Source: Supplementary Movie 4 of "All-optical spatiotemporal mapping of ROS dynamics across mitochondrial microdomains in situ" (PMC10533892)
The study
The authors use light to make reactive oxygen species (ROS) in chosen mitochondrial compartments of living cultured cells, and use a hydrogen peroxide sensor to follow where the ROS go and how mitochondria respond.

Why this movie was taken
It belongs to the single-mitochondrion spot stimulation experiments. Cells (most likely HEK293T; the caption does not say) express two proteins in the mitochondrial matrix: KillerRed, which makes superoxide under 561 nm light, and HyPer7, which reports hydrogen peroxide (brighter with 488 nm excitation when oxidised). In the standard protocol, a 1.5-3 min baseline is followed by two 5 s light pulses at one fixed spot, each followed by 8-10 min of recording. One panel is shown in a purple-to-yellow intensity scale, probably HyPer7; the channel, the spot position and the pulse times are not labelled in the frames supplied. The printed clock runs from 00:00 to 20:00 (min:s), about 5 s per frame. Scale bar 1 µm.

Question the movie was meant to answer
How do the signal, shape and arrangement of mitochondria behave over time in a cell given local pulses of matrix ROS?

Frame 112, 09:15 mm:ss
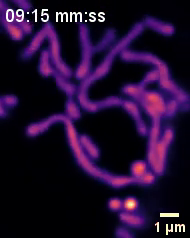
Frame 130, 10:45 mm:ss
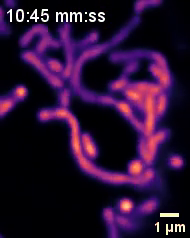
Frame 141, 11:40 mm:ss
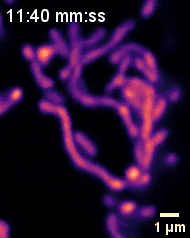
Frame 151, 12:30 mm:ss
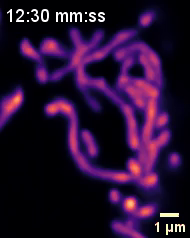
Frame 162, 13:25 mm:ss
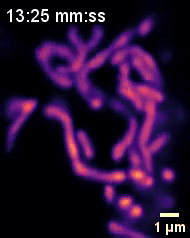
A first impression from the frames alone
The tubule with only about 5% of its KillerRed left responds most to the second pulse. Seen: the tubule brightens clearly in one step at 10:45 and stays bright. Notes: nearly all its KillerRed was lost at the first pulse. If its own KillerRed were the main source, its response should be among the smallest. Possible explanations: peroxide entering from neighbours; weaker scavenging because peroxiredoxin 3 was hyperoxidised or its reductant spent by the first pulse; a chemically active but dark KillerRed pool; or simply the most light falling there. The weakened-defence reading is not considered in the notes.

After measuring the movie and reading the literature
KillerRed-poor mitochondrion answers the second light pulse most
In the one cell where this could be measured, a mitochondrion that had lost about 90-95% of its visible light-driven oxidant maker (KillerRed) in a first light pulse showed a peroxide-sensor rise at the second pulse about twice the average of KillerRed-richer neighbours; an independent second cell did not repeat this, and the cause is untested.

The deciding tests are missing. Nothing here measures peroxiredoxin 3, light at the spot, or oxidant made by bleached KillerRed. The one independent stimulated cell did not repeat the effect. What follows concerns one tubule in one cell.

In that cell the observation holds. Supplementary Movie 1 shows it with KillerRed beside HyPer7 and marks the spot and both pulses. The first pulse removed about 94% of the tubule's KillerRed signal; before the second pulse about 5.5% remained by median, 9.5% by mean. At the second pulse its HyPer7 rose by 36-51 display levels (34-55%). Mitochondria 3-5 µm away, holding at least four times more KillerRed, rose by 17-23 (16-25%). The step is about ten times the usual scatter, is absent far from the spot, and has no match in the unstimulated movie. Much of it is gone within two minutes. A second KillerRed-poor structure, 4.4 µm from the spot, rose by only 16 levels, so low KillerRed by itself does not give a large response.

The cause is untested. HyPer7-only mitochondria respond to neither pulse, so KillerRed or its earlier action is needed. Neighbour peroxide is unlikely: there is no overall trend with distance to KillerRed-rich pixels, and outer-membrane sensors do not jump, although the few closest pixels rose most. A simple dose account falls short: the tubule bleached by a similar fraction at both pulses, so light times remaining KillerRed predicts no more than the 4-5 µm response (inference). But that rests on compressed 8-bit values near their floor.

Two readings stay level at about 30% each. Scavenging may not have recovered: HyPer7 was still raised before pulse 2, and the rise per KillerRed lost grew most where the first dose was largest, though it fell at 8-15 µm. Or bleached KillerRed may still make oxidants: HyPer7 already fell more steeply with distance than KillerRed loss at pulse 1. Movie 3 speaks against both as general rules. There KillerRed-poor mitochondria near the spot responded no more than richer ones, although an off-target first pulse and movement weaken that test.

The paper plots the group effect: HyPer7 returns to the same level after pulse 2 with far less KillerRed lost, and in MEFs the rise is as large or larger. It speaks of lower photosensitisation capacity and overwhelmed antioxidants. Only the within-cell comparison by remaining KillerRed was not found there. Threshold-like peroxide buffering is known in cells. External peroxide given after pulse 1 would help to decide between the readings.

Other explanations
1. Dark or partly bleached KR still makes oxidant, or oxidant follows light rather than fluorescent KR (about 30%). For: at pulse 1 HyPer7 already falls more steeply with distance than KR loss, here and in Fig. 5a. It needs KR or its history, because HyPer7-only mitochondria respond to neither pulse (Supp. Fig. 3). Against: literature read says oxidant production accompanies bleaching, and KR-poor objects near the spot in Movie 3 did not respond strongly. No direct test.
2. Ordinary dose: brighter light at the spot times the 5-10% residue, with display floor and possible probe saturation at pulse 1 (about 25%). For: fluence at the spot is unmeasured; 32 clipped pixels at pulse 1; residue near the display floor. Against: the tubule bleached by a similar 93-94% at both pulses (k about 2.7), so light x remaining KR (about 9-15) predicts no more than the 4-5 µm response (17), not 36-51. No flattening is seen within pulse 1.
3. pH, depolarisation or another non-peroxide effect on single-excitation HyPer7 (about 10%). 561 nm light depolarises even without KR (text); HyPer7-only controls are flat; no C121S control was found for spot pulses. Loss of FRET quenching is unlikely, as little KR was left to bleach.
4. Peroxide from neighbours (about 5%). Against: no overall relation to distance from KR-rich pixels (Spearman -0.09) and a 49-level rise in parts 1.8-3 µm away; OMM HyPer7 does not jump at either pulse (Fig. 5b). For: the 8 skeleton pixels within 0.6 µm of KR-rich pixels rose most (66), and the rise hardly depends on distance to the spot within the tubule (Spearman -0.15).

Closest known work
Nearest: the source paper PMC10533892 (opened): same cell and protocol; group-level second rise with less KR lost. Left as new: only the comparison within one cell, where the KR-depleted tubule responds more than KR-richer neighbours. PMC4891068 (opened by keyword): in yeast and HEK293, H2O2 rises faster and peroxiredoxin hyperoxidises once buffering is exceeded; same threshold logic, but external peroxide, whole cells, no second light pulse. PMC4686120 (opened by keyword): oxidant production said to accompany KR bleaching; tumours, no peroxide sensor. PMC7709005 (opened, bleaching passages): KR/SuperNova photostability methods only. PMC11852172 and PMC6745495 (abstract openings only): peroxiredoxin ultrasensitivity and mitochondrial hyperoxidation; no optical pulses.

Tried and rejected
Noise, focus or spliced frame: step about 10 SD, none far away, none in Movie 2. Clipping at pulse 2: none. KR refilling: median flat at about 3, though the mean rose from about 3.5 to 5.5-8 at times, which may include neighbours entering the zone. Simple KR-loss calibration from pulse 1: predicts about 5-9 levels, observed 36-51. Neighbour peroxide: no overall trend, but the closest few pixels rose most, so weakened rather than excluded. Movie 3 as a replicate: did not repeat, with movement and repeated frames as confounds. The short parallel tubule brightens by eye but the skeleton did not capture it, so it is not counted. Three searches for KillerRed bleached-state or matrix HyPer work and three on peroxiredoxin and repeated pulses found no direct test.

